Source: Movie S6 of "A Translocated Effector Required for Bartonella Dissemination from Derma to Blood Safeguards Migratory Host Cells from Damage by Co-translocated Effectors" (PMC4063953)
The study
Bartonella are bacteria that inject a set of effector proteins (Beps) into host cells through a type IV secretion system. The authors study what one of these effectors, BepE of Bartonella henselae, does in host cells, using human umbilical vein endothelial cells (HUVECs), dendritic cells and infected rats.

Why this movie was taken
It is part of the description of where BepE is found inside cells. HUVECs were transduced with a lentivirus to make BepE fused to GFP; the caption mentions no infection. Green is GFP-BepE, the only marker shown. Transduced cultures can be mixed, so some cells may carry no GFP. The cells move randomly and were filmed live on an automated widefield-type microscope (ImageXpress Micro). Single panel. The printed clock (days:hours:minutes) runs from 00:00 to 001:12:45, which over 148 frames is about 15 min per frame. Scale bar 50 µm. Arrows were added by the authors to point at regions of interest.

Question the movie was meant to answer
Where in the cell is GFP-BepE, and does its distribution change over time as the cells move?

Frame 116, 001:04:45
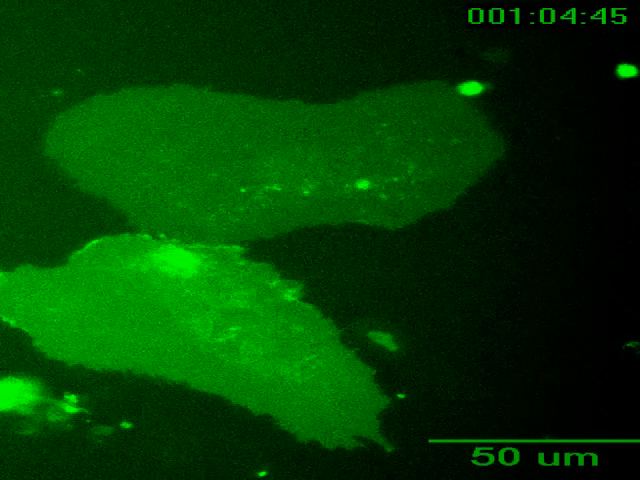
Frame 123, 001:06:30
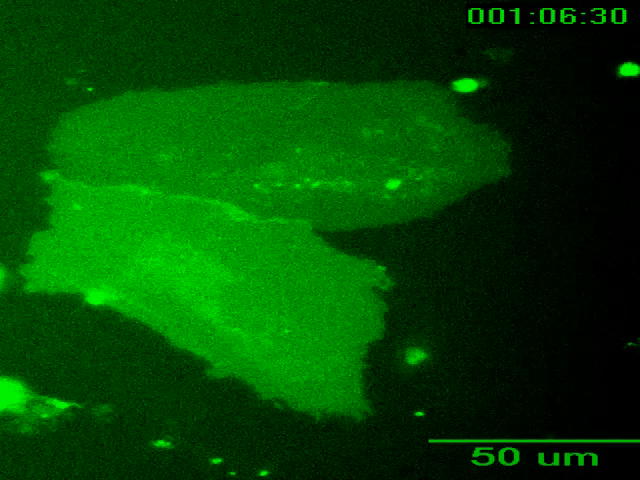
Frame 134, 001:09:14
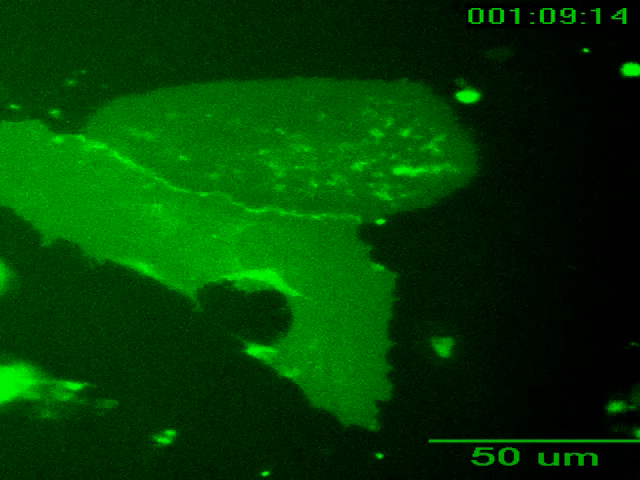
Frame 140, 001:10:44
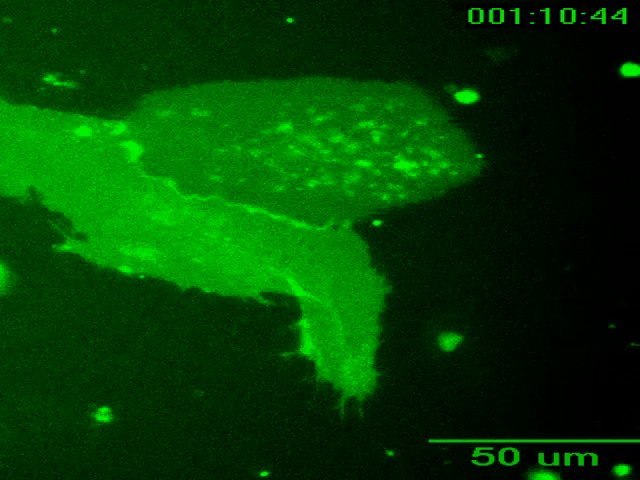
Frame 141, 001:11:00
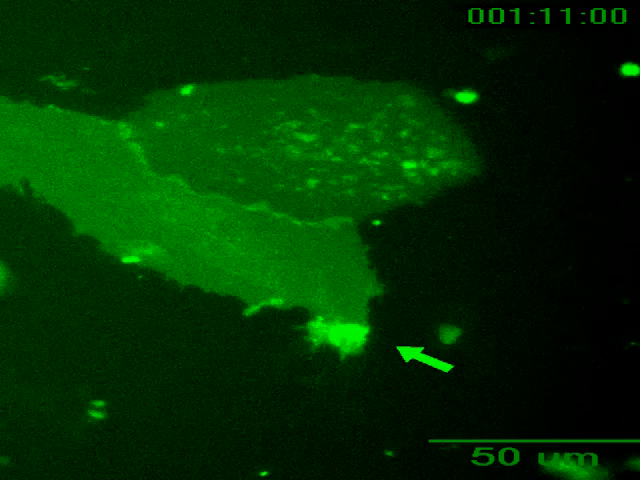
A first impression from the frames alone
BepE puncta multiply in one half of one low-expressing cell. In the frames, a few GFP-BepE puncta at about 001:03:15 become a row inside the re-spread edge (001:05:15), then dozens spread through one half of the cell by 001:12:45. The brighter lower cell beside it gains no comparable population, so expression level alone does not predict the puncta. The row lies near the margin that had withdrawn and then been overtaken by new lamella, so membrane taken up after withdrawal may have seeded it; that is inference. Endosomes, lysosomes, autophagosomes or GFP aggregates are all possible. The notes report the increase but not the contrast with the brighter cell.

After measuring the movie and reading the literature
Bright effector spots build up in one cell
In the last ten hours of the film, one dim endothelial cell making a fluorescent bacterial protein gathers about seven times more bright internal spots than before while its one brighter neighbour gathers none; one of four cells scored in another film shows a clear rise too, and what the spots are and what starts them was not tested.

BepE is a Bartonella protein that sits at the endothelial cell membrane, at contacts and at withdrawing tails. Does it also build up inside one cell late in Movie S6, and why? The tests that would settle the cause cannot be run here: there is no organelle marker, no membrane dye, and the GFP-only control in Movie S4 is too saturated to score.

The build-up itself is real in the one cell where it was claimed. After correcting for display rescaling, puncta rise from a median of 5 per frame before frame 110 to 34 at the end, and their share of interior GFP from 1.4% to 7.1%. With one absolute threshold, the single brighter neighbour stays at 0-11 while the faint cell goes from 10 to 46. Implanting the faint cell's real spots into the neighbour recovers about 60-70% of them, so a similar population there would have shown; dimmer spots might not. Bead sharpness rules against focus drift. Contraction explains the brighter diffuse signal but not the larger number.

Two parts of the finding need narrowing. Puncta were already present at frames 95-104 and dipped before rising. And the contrast with brightness holds for one pair of cells.

The idea that withdrawal seeded the puncta has some support and some against it. From frame 114 puncta are closer to the withdrawn edge than random points, 5.7 against 13.6 µm at frame 118. But they are not closer at frame 112, just after withdrawal, and only 3 of 36 lie within 4 µm at the end. A cell body lying near that edge would give the same pattern.

I favour, at about even odds, a plain account: BepE-bearing membrane slowly collects in the cell's own vesicles. One of four scored cells in Movie S4 rises clearly, from 0.4% to 3.9%; one rises weakly, one shows no steady trend and one loses its puncta. Those cells also express BepC. So the build-up is variable, not general. Fixed cells in Fig. 7B and Fig. S4B carry GFP-BepE puncta, some overlapping a membrane-labelling lectin. That these are the same vesicles is inference.

Transfer from the neighbour remains possible: a bright process tears away at the contact, and HUVECs are known to take up each other's junction material. Autophagy is reported for B. quintana BepE, while B. henselae BepE was reported as not ubiquitinated. Autofluorescence, aggregation and filming stress are not excluded.

The source passages read do not report the increase, though their figures show such puncta. What is new is small: a time course in one live cell.

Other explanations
1. Membrane taken up at the withdrawn edge seeds the puncta (first reader), about 0.16. For: puncta are nearer than random interior points (x > 200) to the right part of the edge at its frame-110 position: median 5.7 against 13.6 µm at frame 118 (p = 0.003) and 8.3 against 13.8 at frame 120 (p = 0.003). Against: no difference at frame 112 (12.1 against 14.3, p = 0.55), just after withdrawal; only 6 of 15 lie within 4 µm at frame 118 and 3 of 36 at frame 148; puncta precede frame 110; most arise hours later; the rising S4 cell shows no such event. The random null does not separate 'edge' from 'cell body near the edge'. The direct test, a membrane dye pulse, cannot be run here. 

2. Uptake from the bright neighbour or GFP debris, about 0.12. For: a bright process tears away at frames 104-110, debris crosses the cell at frames 87-104, and endothelial trans-endocytosis including cytosolic GFP is published. Against: the one large spot does not dwindle steadily as small ones multiply (117 at frame 112, 54 at 130, 83 at 148), although its fall between 112 and 130 goes the other way, and the tracker may switch spots. 

3. Autophagosomes through BepE ubiquitination, about 0.06. Reported for B. quintana BepE; a review says B. henselae BepE was not ubiquitinated. Ubiquitin-independent autophagy is untested. 

4. Autofluorescent lysosomes, stress late in filming, or GFP aggregates, about 0.12. GFP-only cells in S4 are too saturated to score. Green and red puncta-scale signal correlates in the rising S4 cell (r 0.36-0.84); shared compression and merging make this weak, but it leaves autofluorescence open. 

5. Focus drift or display scaling: rejected.

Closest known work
Nearest: PMC4063953 (source, passages and figures opened): same construct and cell type, internal GFP-BepE puncta visible in fixed cells; what is left is the rise over time in one live cell and its absence in the neighbour. 
PMC3946293 (passages opened): HUVECs internalise neighbours' VE-cadherin and cytosolic GFP as vesicles; precedent for rival 2, different cargo. 
PMC8714903 (passages opened): review citing Wang et al. 2019, B. quintana BepE ubiquitinated and inducing selective autophagy, B. henselae BepE not ubiquitinated. The primary paper was not found in the open collection and not read. 
PMC6509941 (passages opened): review, ubiquitination and degradation of B. quintana BepE; no live puncta in those passages. 
PMC11556746 (passages opened): BepE at the plasma membrane, phosphatidic acid binding by BID domains; no puncta time course in those passages. 
PMC7842960: seen in searches only, not opened.

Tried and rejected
First two segmentations merged the two cells and were discarded, with the a check counts. The bright-cell counts by relative threshold were shown by implanting real spots to recover under half of them, so the contrast now rests on the absolute threshold. The first S4 count, with a low threshold and a mask including cell edges, found no change in the cell now called rising (26 to 31); it rises only with the stricter contrast and integrated excess. My first S4 sample of two cells overstated the repeat; two more were added. My earlier argument that the row lies mostly well away from the withdrawn edge was tested and came out against me: puncta are closer than chance at frames 114-148. Fragmentation of one large body was not supported, with a tracking caveat. Locating the nucleus by averaging gave only a hint.

